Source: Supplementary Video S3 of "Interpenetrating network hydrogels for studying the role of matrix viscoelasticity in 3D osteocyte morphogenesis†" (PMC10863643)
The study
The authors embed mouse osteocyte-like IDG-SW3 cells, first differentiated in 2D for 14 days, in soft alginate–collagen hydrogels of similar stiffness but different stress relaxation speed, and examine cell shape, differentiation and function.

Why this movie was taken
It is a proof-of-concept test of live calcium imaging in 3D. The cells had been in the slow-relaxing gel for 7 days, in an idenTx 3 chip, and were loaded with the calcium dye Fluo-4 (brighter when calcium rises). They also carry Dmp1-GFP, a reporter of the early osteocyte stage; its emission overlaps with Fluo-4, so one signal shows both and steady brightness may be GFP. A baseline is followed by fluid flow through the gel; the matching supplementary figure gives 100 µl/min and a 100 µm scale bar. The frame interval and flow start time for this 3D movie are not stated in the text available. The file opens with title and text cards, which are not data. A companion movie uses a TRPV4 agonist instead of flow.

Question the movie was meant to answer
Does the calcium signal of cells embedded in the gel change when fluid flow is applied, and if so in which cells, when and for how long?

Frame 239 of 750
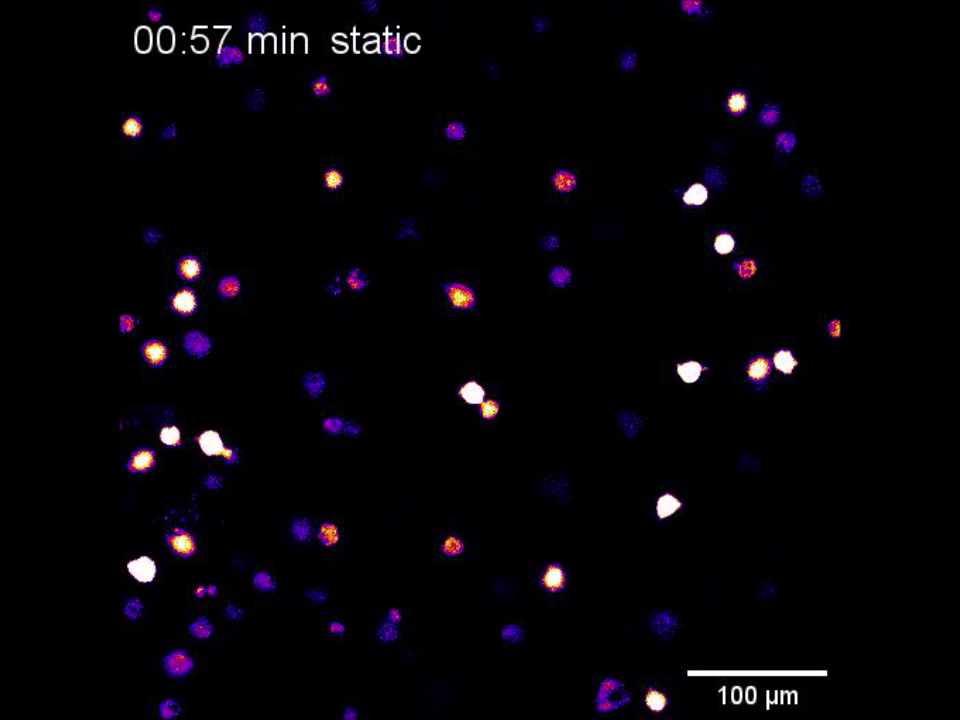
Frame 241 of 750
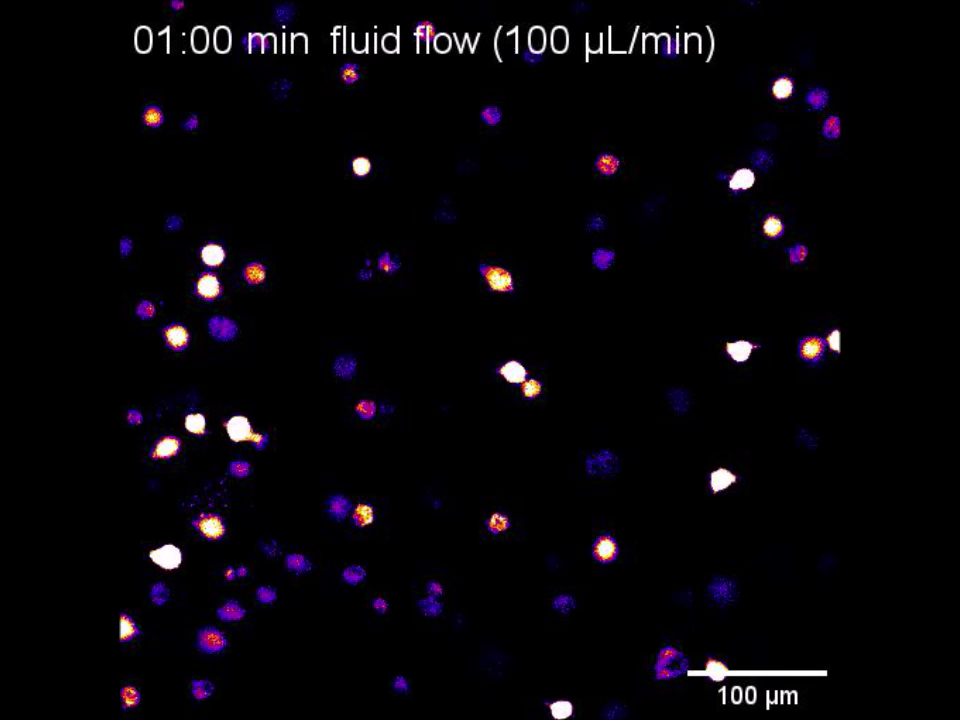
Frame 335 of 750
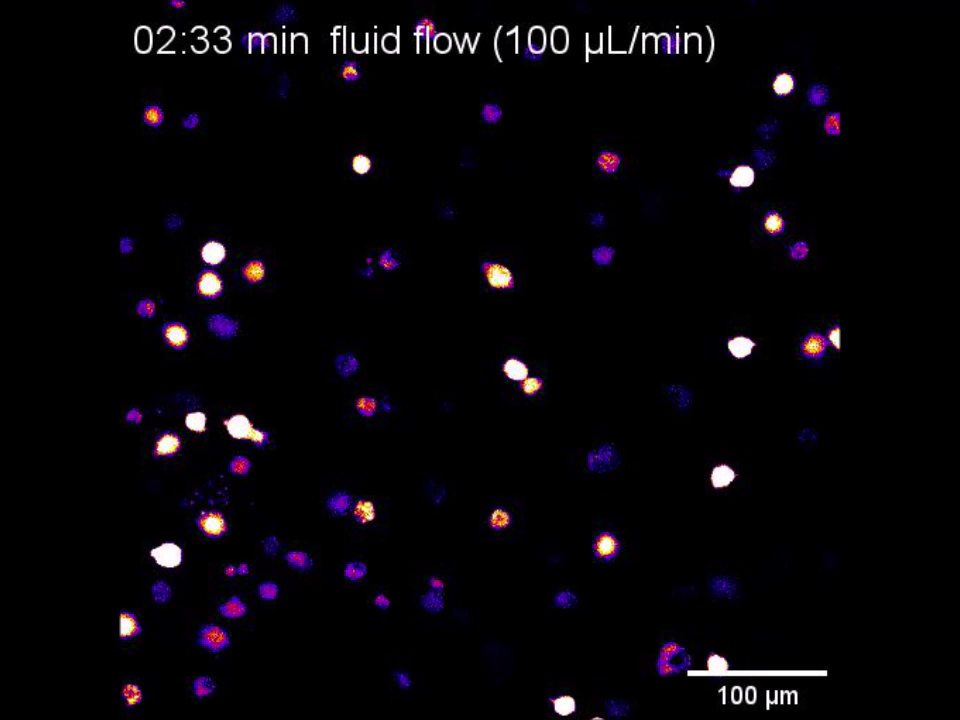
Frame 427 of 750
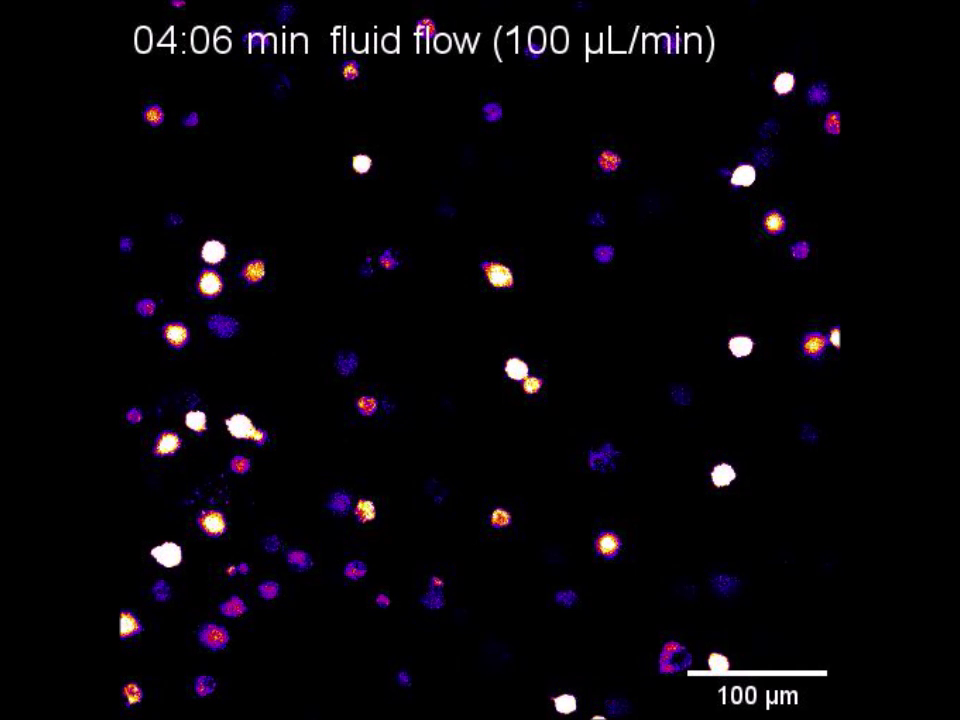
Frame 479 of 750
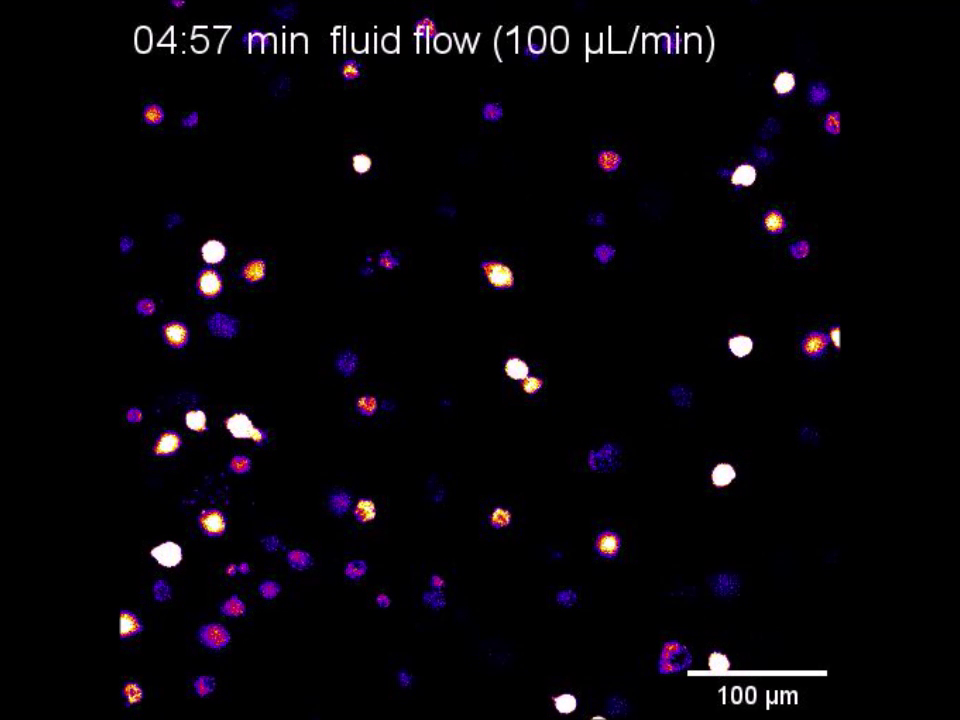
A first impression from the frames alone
One cell fires near-even trains, goes silent for about 90 s, then resumes at a slower pace while the gel is almost still. From the notes' measurements, this cell peaks at 01:15-01:18, 01:27 and 01:39 (about 12 s apart). It is then silent until a probable rise at 03:12-03:15, followed by 03:33 and a probable 03:54 (about 21 s apart), and a full-size spike at 04:45. It showed no spike in the one-minute baseline. Even spacing within each train, a long pause and a longer second interval suggest a store-refilling or IP3 oscillator being slowly retuned, not a passive readout of strain: the second train comes when local displacement has nearly stopped. A sustained weak drive from drag or residual ATP is an inferred cause. Two of the late peaks are only probable, so the second interval is weakly supported, and this is one cell. The three-second sampling limits the timing, and a short baseline cannot exclude a spontaneous rhythm.

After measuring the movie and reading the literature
One cell spikes, pauses, then spikes again
Under steady fluid flow one gel-embedded bone cell (of about 55 to 59 spots measured) gave three brief calcium spikes, stayed quiet for about a minute and a half, then gave four more widely spaced spikes; the paper already plots this trace, and seven spikes in one cell cannot show a tuned rhythm.

First, what cannot be tested. Whether stores, IP3 or ATP set the timing needs manipulations the movie lacks, and whether flow is required needs long static recordings. The oscillator claim therefore stays open.

What is seen: one cell, out of 55 regions measured, fires in two groups under continuous flow. It is flat for the one-minute baseline, spikes at 1:15-1:18, 1:27 and 1:39, goes quiet, then spikes at 3:12-3:15, 3:33, 3:54-3:57 and 4:45. The 54 other regions show no matching change, the cell's centre does not jump, and no pixel is clipped. Two late peaks are weaker. They miss the authors' 9-SD rule for 2D data, and an untracked region loses them, but a tracked trace recovers all seven and the authors' plot shows them.

Gel drift falls from about 8 px/min after onset to under 0.5 px/min during most of the late spikes. Bulk gel movement therefore does not drive the late activity, though flow, and probably shear, continues.

The rhythm is weaker than claimed. Early intervals are about 12 s; late ones are about 20, 22 and 50 s. The coefficient of variation is 0.93. Random sequences reach that 39% of the time with no dead time, but 7.5% with a 9 s dead time, and a pause this long occurs in about 9%. The matching neighbouring intervals occur by chance in about 1%, a result against plain randomness, but I chose that test after seeing the data. Seven spikes cannot settle the question.

Flow as trigger is plausible but not proven. None of 57 regions on the static frames spikes in the static minute, and all four responding regions fire only after onset. Yet seven random events would leave this cell's first minute empty 21% of the time. The other three responders stop by 1:48. In the 2D flow movie 1 of 44 regions fires once more after a long gap, and none has a second train.

The authors already box this cell in Fig. S6C and plot it in Fig. S6D, noting multiple responses from individual cells. Figs 2 and 6 and the supplementary methods add no analysis of the pause. The gel had been treated with alginate lyase to let flow through. Repeated, unsynchronised peaks throughout flow are known in MLO-Y4 osteocytes (PMC4861344).

The most likely reading is ordinary, irregular repetitive spiking in one cell under continuing flow. What remains new is a pause and wider spacing in a single plotted trace.

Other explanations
1. Store-refilling or IP3 oscillator retuned during flow (first reader), about 12%. For: early pair 10.5-12 s, then 18-24 s; the 1% pair match; two late spikes rise over two to three samples and fall within one. Against: last interval 48-51 s; 1 cell, 7 spikes. Decisive test (stores, external calcium) cannot be run.

2. Spontaneous activity unrelated to flow, about 15%. For: seven random events would leave the first minute empty 21% of the time, so this cell's baseline does not exclude it. Against: 0 of 57 static regions spike and the first spike falls with the other three responders between 1:15 and 1:48. A long static recording does not exist here.

3. Gel strain directly read out, for all spikes, about 5%. Early spikes come while the gel settles, late ones when it is nearly still. Flow is still on, so shear at the cell persists and is unknown.

4. Artefact (focus, drift, duplicated frame, clipping), about 3%. Checks argue against it.

Alginate lyase pretreatment is a condition common to all of these and cannot be separated.

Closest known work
PMC10863643 (source, opened): same cell, same trace in Fig. S6D. Left over: only the interval and pause measurements.

PMC4861344 (opened, passages), nearest other paper: most MLO-Y4 osteocytes under oscillatory shear give a first calcium peak, then further peaks not synchronised to flow for as long as it lasts. Differs: 2D, other line, oscillatory flow; no two-train pattern in the passages read.

PMC5859015 (opened, passages): load- and flow-induced repeated calcium oscillations in osteocytes, citing dependence on external calcium, ATP and stores; 0.012 ± 0.004 Hz in loaded bone, against 0.030 Hz here averaged over flow. No pause analysis in the passages read.

PMC2917103 (opened, passages): calcium spike intervals are random sequences in several cell types. Differs: model and astrocytes, no flow.

PMC12649886 (opened, passages): osteocytes on 3D scaffolds under flow with calcium imaging; no train timing found in those passages.

Left as new: a 90 s pause and wider later spacing in one cell, an unreplicated detail of a plotted trace.

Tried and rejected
First trace followed the wrong neighbour at (404,366) through a coordinate error; it showed no spikes and was discarded.
Static-phase hits in the main movie came from regions placed on the flow frames; with regions placed on the static frames there were 0 of 57.
Baseline hits in S2 with the first detector were step dimming.
Common-mode brightness, motion and clipping rejected.
Even spacing of the whole second train rejected: third interval 48-51 s.
My earlier reading that CV 0.93 shows random firing was narrowed: it is compatible with randomness but does not favour it over clustering once a 9 s dead time is assumed.

